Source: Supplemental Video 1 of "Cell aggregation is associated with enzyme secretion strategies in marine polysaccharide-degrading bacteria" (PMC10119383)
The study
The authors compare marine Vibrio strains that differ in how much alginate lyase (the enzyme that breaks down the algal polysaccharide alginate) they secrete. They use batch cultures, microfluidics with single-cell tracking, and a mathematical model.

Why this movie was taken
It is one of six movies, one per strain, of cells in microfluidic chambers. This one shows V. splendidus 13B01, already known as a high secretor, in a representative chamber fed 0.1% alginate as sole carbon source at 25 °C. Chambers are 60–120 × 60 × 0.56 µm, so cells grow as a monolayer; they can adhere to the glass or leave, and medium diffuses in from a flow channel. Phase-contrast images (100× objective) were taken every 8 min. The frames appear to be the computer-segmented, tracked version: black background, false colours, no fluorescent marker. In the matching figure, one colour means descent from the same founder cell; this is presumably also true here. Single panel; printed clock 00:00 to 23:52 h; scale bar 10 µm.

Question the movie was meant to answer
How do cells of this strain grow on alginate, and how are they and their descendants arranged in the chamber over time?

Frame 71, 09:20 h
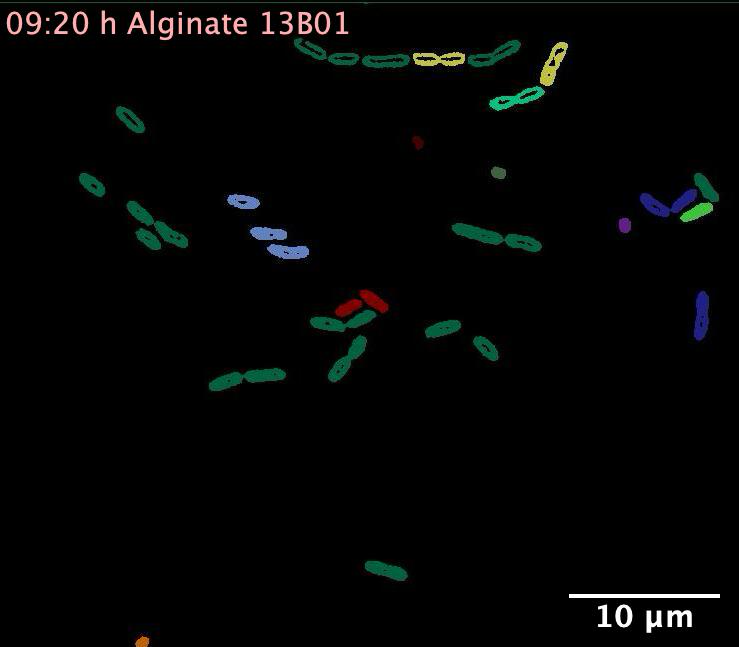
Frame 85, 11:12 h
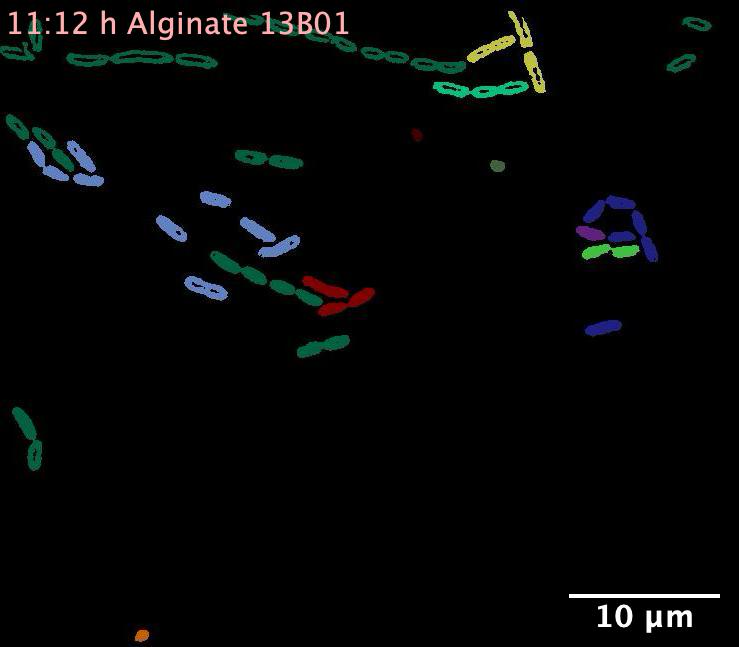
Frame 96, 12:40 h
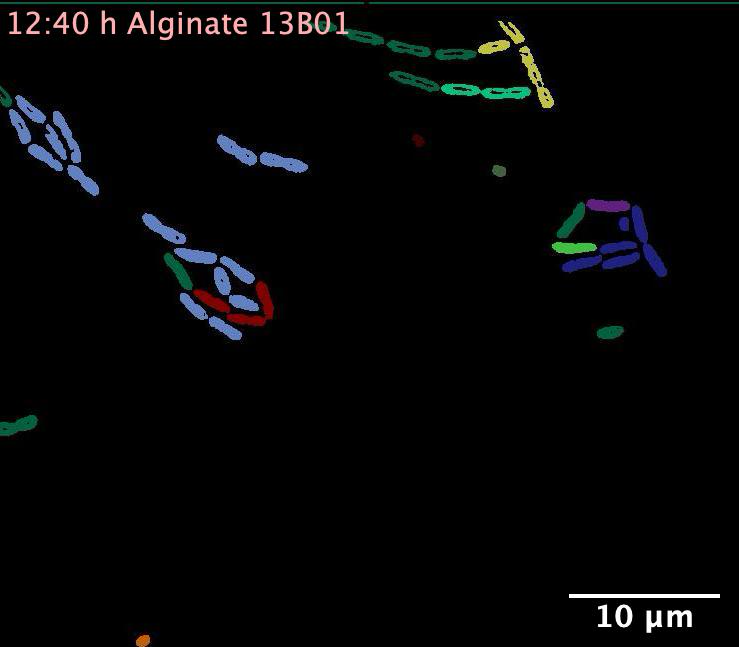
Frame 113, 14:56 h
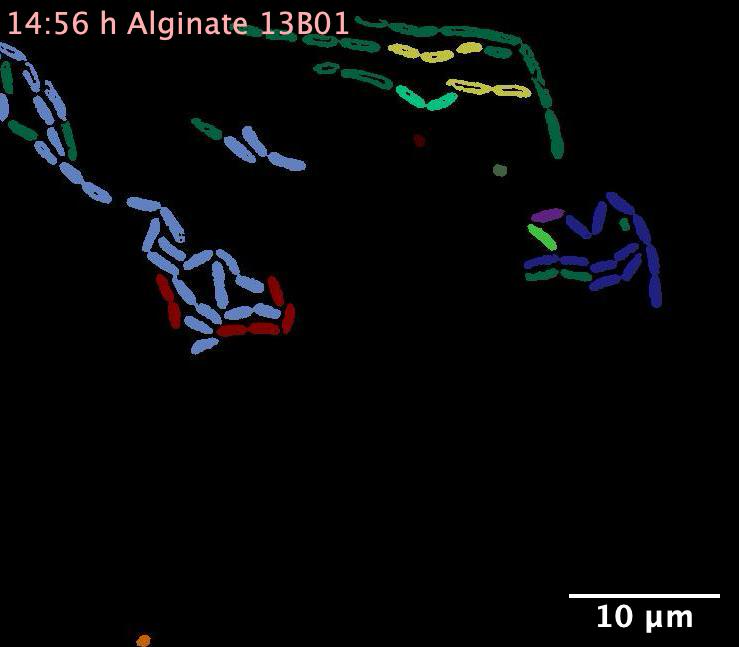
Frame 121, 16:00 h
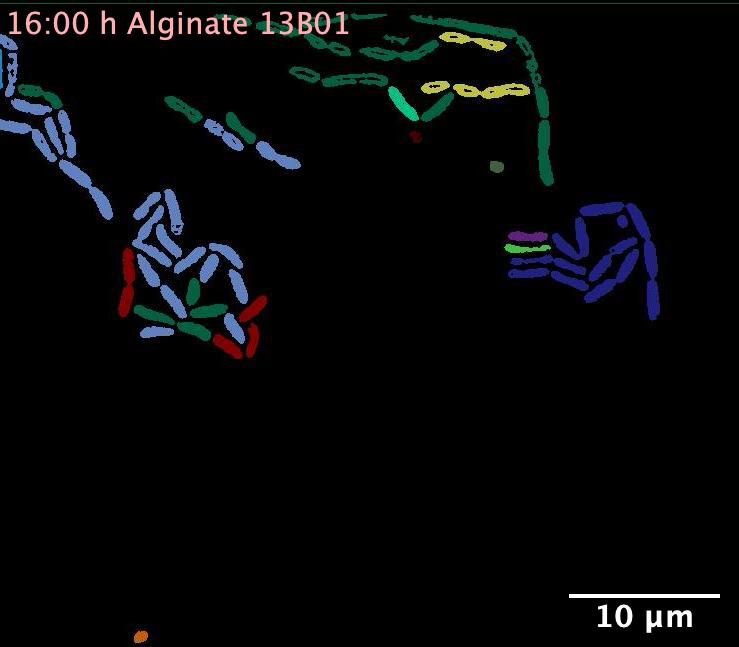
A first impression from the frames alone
Daughters begin to stay just as elongation slows. Seen: until about 11 h many newborn rods leave. From about 12:40 to 14:56 nearly every settled rod divides and keeps its daughters (11 to about 21 and 8 to about 16), while length or area doubling lengthens from about 2 h to about 4 h. Known from my earlier notes: digested alginate can disperse V. cyclitrophicus groups. Inference: scarcer products per cell may switch a strong secretor from dispersal to retention, the reverse of simply leaving when food runs short. Alternatives: adhesin build-up over time, selection for sticky cells, or loss of flow. One chamber gives the timing, not the cause.

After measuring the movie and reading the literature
Roaming bacteria settle down as growth slows
In one chamber of a seaweed-sugar-eating marine bacterium, settled cells went from leaving often (35 of 214 cell-frames at 6-10 h) to almost never (1 of 578 at 13-15 h) while growth roughly halved, but which change came first, and whether one causes the other, could not be shown.

What is missing comes first. The idea that scarce breakdown products make cells stay needs replicate 13B01 chambers, a measure or step-up of products, and motility or adhesion reporters. None is available, so the cause is untested. Everything below is one chamber.

The observation holds. Vibrio splendidus 13B01 cells that had settled were often gone by the next frame at 6-10 h (35 of 214 cell-frames), less at 10-12 h (19 of 317), and almost never at 13-15 h (1 of 578), with a few losses later. Single-cell growth was about 0.37 per hour to 10 h, 0.25 at 10-12 h and 0.17-0.19 at 12-16 h, by area and length. Untracked cluster areas double in about 3.4 and 4.5 h.

The description needs two changes. Most early disappearances are not newborns: of 264 objects that vanished at 6-10 h, 187 had been present for one frame. Daughter loss is real but was followed by eye only in the founder pair, three rounds of three. Arrivals end together with departures, 151 to 7 per two hours, and the central cluster partly forms from rods that join it, while lineage colour jumps between unrelated cells. The change is a field-wide end of roaming, not only daughters staying.

The link with growth is unresolved. Leaving may have begun to fall earlier, but 12 of 50 versus 23 of 164 is not significant, and growth may dip by 9 h. Leavers and stayers grew alike at 8-11 h (18 and 24 tracks, p=0.81); at 10-13 h leavers were faster, 0.282 against 0.222 (13 and 35 tracks, p=0.18), which leans towards the first reader. Another high secretor, 9ZC13, slowed about tenfold without less leaving, but it is another strain. Flow or supply change could move both curves.

The paper says cells stay or disperse after division and plots cell number over time and growth against number; I found no leaving rate over time. Figs S4 and S5 were read as legends only. The nearest paper reports 13B01 aggregates with continuing attachment and detachment; what is left as new is the near-stop of that exchange. Products disperse V. cyclitrophicus, and Caulobacter stays together on polymer and leaves on monomer. This is a modest new case of a known kind. The authors' seven 13B01 chambers could settle the order.

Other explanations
(a) Scarcer products per cell switch cells to retention (the finding's idea), about 20%. For: coincident timing; the weak leaver/stayer difference at 10-13 h; crowded cells grew more slowly (0.199, n=17) than sparse ones (0.296, n=15) at 10-13 h, confounded with time; Caulobacter stays together on polymer and leaves on monomer. Against: no growth difference by fate at 8-11 h (18 versus 24 tracks); slowing without a fall in leaving in 9ZC13, where growth went from 0.53 to 0.05 /h while settled loss stayed at 0.10-0.26 /h (another strain); exhaustion dispersed Caulobacter. Products not measured.
(b) Selection or gradual adhesion, with movers leaving or captured by clusters, about 15%. For: rods join at frames 86-90. Against: alone it does not explain the end of arrivals.
(c) Flow or supply change, or fewer swimmers entering, about 10%. For: arrivals, departures and growth fall together. Against: nothing direct; flow is not visible.
(d) Segmentation artefact: rejected for leaving (seen by eye) and for slowing up to 16 h (area, length and region areas agree). The late 0.11 /h may be biased low by crowding: the paper's 13B01 values at high numbers stay above about 0.2 /h after dropping the 20% of cells with negative growth.

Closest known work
Nearest: PMC6792450 (opened, passages): same strain on alginate in flasks; loosely packed aggregates whose cells continuously rearrange by attaching and detaching. Same: a mobile strong secretor. Left as new: in this chamber the exchange almost stops, with a time course.
PMC10119383 (source, main text read): same strain and chambers; growth against density and strain-level dispersal, no change of dispersal with time.
PMC11493405 (opened, passages): V. cyclitrophicus ZF270; digested alginate speeds growth and triggers motility and dispersal. Same direction; differs by an imposed switch, another strain and the opposite transition.
PMC8397785 (opened, passages): Caulobacter forms clonal microcolonies on xylan, disperses on xylose or on exhaustion; a xylose-to-xylan switch starts small microcolonies. Same: staying depends on nutrient. Differs: external switches, stalked/swarmer cycle.

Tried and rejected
My own earlier claim that leaving fell before growth slowed: withdrawn, 12/50 versus 23/164 is not significant. Lineage colours as descent: rejected. Loss of all objects as a leaving rate: rejected, 187 of 264 at 6-10 h were one-frame visitors; settled cells used instead. First length run returned nothing because of a filter error, redone in a check. First multi-movie run gave no output, redone for two movies. 1F111 growth values were too noisy to use (many near zero), though its settled loss stayed at 0.31-0.50 /h after 4 h. Isolated-pair area test uninformative because other cells cross the region.

